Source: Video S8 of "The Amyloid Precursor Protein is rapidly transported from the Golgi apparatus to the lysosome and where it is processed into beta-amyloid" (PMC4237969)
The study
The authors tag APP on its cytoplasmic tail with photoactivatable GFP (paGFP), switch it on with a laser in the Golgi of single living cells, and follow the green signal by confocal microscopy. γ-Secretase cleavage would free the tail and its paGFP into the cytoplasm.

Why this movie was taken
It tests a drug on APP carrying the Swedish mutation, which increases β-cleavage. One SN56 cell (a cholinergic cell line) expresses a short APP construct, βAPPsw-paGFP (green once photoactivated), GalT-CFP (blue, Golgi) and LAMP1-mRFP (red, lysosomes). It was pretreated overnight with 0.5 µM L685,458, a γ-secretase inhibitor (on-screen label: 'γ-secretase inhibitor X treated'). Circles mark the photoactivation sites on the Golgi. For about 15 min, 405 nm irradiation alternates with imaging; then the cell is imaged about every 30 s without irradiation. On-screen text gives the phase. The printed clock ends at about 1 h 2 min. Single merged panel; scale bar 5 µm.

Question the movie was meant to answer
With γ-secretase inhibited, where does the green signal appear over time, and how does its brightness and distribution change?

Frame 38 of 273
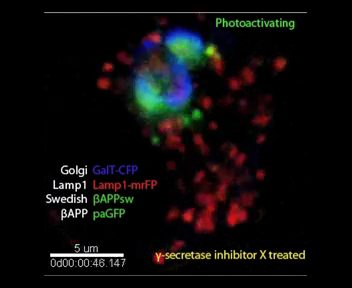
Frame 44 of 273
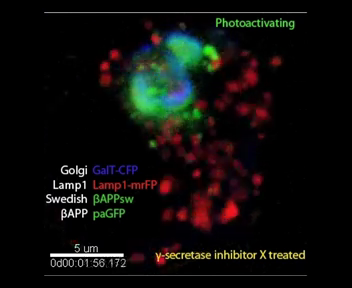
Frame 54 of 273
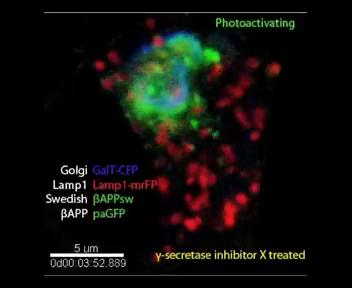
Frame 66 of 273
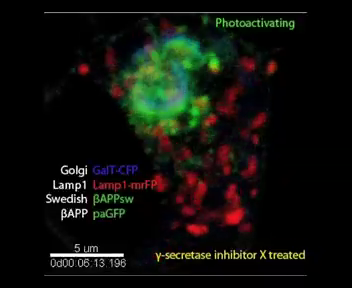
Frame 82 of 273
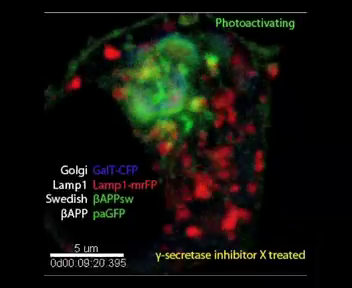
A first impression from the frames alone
A nearly stationary body changes from paGFP-rich to LAMP1-rich and then loses paGFP while pulses are still running. Seen: the body is bright and mostly paGFP by frames 44-55. It is a paGFP part stacked on a LAMP1 part at 63-86, mixed and LAMP1-dominated at 90-94, and a dim mixed body at 100-117. A paGFP/LAMP1 strand lies there at 122-125. The order runs one way over about 10 min at almost one place, while the Golgi beside it stays bright. Established: the paGFP tail faces the cytosol, so acid or lysosomal proteases reach it only after sorting into intralumenal vesicles. Inference: this may be one endosome maturing or transferring cargo into a lysosome, with the uncleaved tail taken inward. That would be a local disposal route for APP stubs when γ-secretase is blocked. The early paGFP may instead come from stray 405 nm activation of APP already there, which would still make the later loss informative. Bleaching by the nearby pulses, defocus or replacement by another organelle are the main alternatives.

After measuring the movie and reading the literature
A lysosome-like body, probably laser-lit, later fades
In one cell, one small body beside the Golgi that already carried the lysosome marker lit up after the first laser pulse, probably because the light landed on it, and later lost most of its green and some of its red over about three minutes, which leaving the focal plane or coming apart explains at least as well as destruction of the green protein.

The cause of this fading cannot be tested here: there are no z-stacks, raw channels or pH-insensitive tag. What can be tested, in one body of one cell, is the sequence.

The body does go from green-dominated to LAMP1-dominated and then loses most of its photoactivated APP while pulses continue. Its green peak holds at 205-226 to frame 84 and falls to 98 by frame 98, about three minutes. Golgi green falls about 4% meanwhile, and 18 other tracked green peaks keep at least 0.81 of their value against 0.37 here, some of those tracks overlapping. So the fading is local.

The maturation story begins from a wrong starting point. A LAMP1 strand lies here before any pulse; after the first pulse its tip is yellow, and only then green with little red. An endosome acquiring LAMP1 would run the other way.

The likely reason is where the light fell. All four circles in this cell have more first-pulse green about 10 pixels below the drawn place than at it. A displacement learned from the other three circles predicts bright green at the fourth, where the body lies (0.53 against 0.17). The overlay is registered with the live images. I infer that the beam activated APP already in or on a LAMP1 body. The displacement is clear in three of six movies, slight in one and absent in two. One of the two is the chloroquine movie, whose lit LAMP1 bodies it therefore does not explain. The nocodazole control also argues against misplaced light in general, and rapid transport, the authors' view, remains possible.

The body also moves roughly a micrometre from the first-lit spot by frame 66, so fading during continued pulses is no paradox. A cell-wide rise in red exaggerates its LAMP1-rich look at frames 82-92. During the main loss red falls too, by about a third, and by frames 122-126 several pieces, some green, occupy the site. That fits leaving the plane or two organelles parting. One of three lit bodies in the chloroquine movie drops in both colours in a similar way; this is weak evidence that such a drop needs no acid.

Against my reading, green fell more than red and stayed low when red recovered at frame 116. Inward sorting of the tail is compatible with that, and lysosomal delivery of APP through intralumenal vesicles is already published. One green neighbour touching LAMP1 did not fade over the same minutes. The source figures for this drug show pooled pixels and still images, not single organelles. I score this as an ordinary event on a probably mis-activated organelle.

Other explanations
For the loss (B is 55%, of which parting or passing of two organelles is about 25 points: green and red halves lie side by side at f44-63 and separate pieces appear at f122-126).
1. Inward sorting with quenching or proteolysis in one maturing endolysosome: about 12%. For: R/G rises from 0.7 to over 2 and other green peaks hold. Against: LAMP1-positive at time zero; red fell too; 1 neighbouring green body touching LAMP1, at about (104,197), kept G 181-198 over f84-98; a similar drop in 1 chloroquine body.
2. Imaging bleaching: about 5%. Golgi green lost about 4% while the body's peak lost about half; the paper's bleach curves take tens of minutes. Local bleaching by pulses is not measured.
3. Residual gamma-cleavage releasing the tail: about 5%, not testable here.
4. Undecided: about 20%.
For the onset: genuine rapid Golgi-to-LAMP1 delivery, the authors' view, about 25%.

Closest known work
Nearest opened: PMC4510853 (passages): APP enters intralumenal vesicles of multivesicular bodies via Hrs/Tsg101 and is degraded in lysosomes, detected with leupeptin. This already establishes the proposed disposal route; what would be left as new is only a timed live example with APPsw under a gamma-secretase inhibitor, which this movie does not establish. PMC4237969 (source, opened): same construct and drug; pooled LAMP1 colocalisation; no single-organelle history. PMC5077117 (opened, passages): same laboratory and method; argues from nocodazole that LAMP1 signal is not accidental irradiation of lysosomes. Abstract only, not opened: PMC5345265 (tetraspanin-6, multivesicular bodies and APP fragments), PMC6263093 (endolysosomal and proteasomal handling of APP fragments), PMC2577128 (multivesicular body maturation).

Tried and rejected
Global focus change or bleaching as sole cause: rejected; Golgi green and the other tracked peaks hold. Red gain jump as sole cause: rejected, green falls in absolute terms, though the jump inflates f82-92. Overlay misregistration as cause of the circle offset: rejected, at most 2 px vertical in six movies. One offset valid for all movies: rejected, S9 and S10 fail, and S8 gains little (0.78 vs 0.71). Fixed vertical strip as plasma-membrane control read zero throughout although membrane was visible, so discarded. Automatic circle detection found only fragments; circles read by eye. Literature search on misplaced 405 nm activation found nothing relevant.

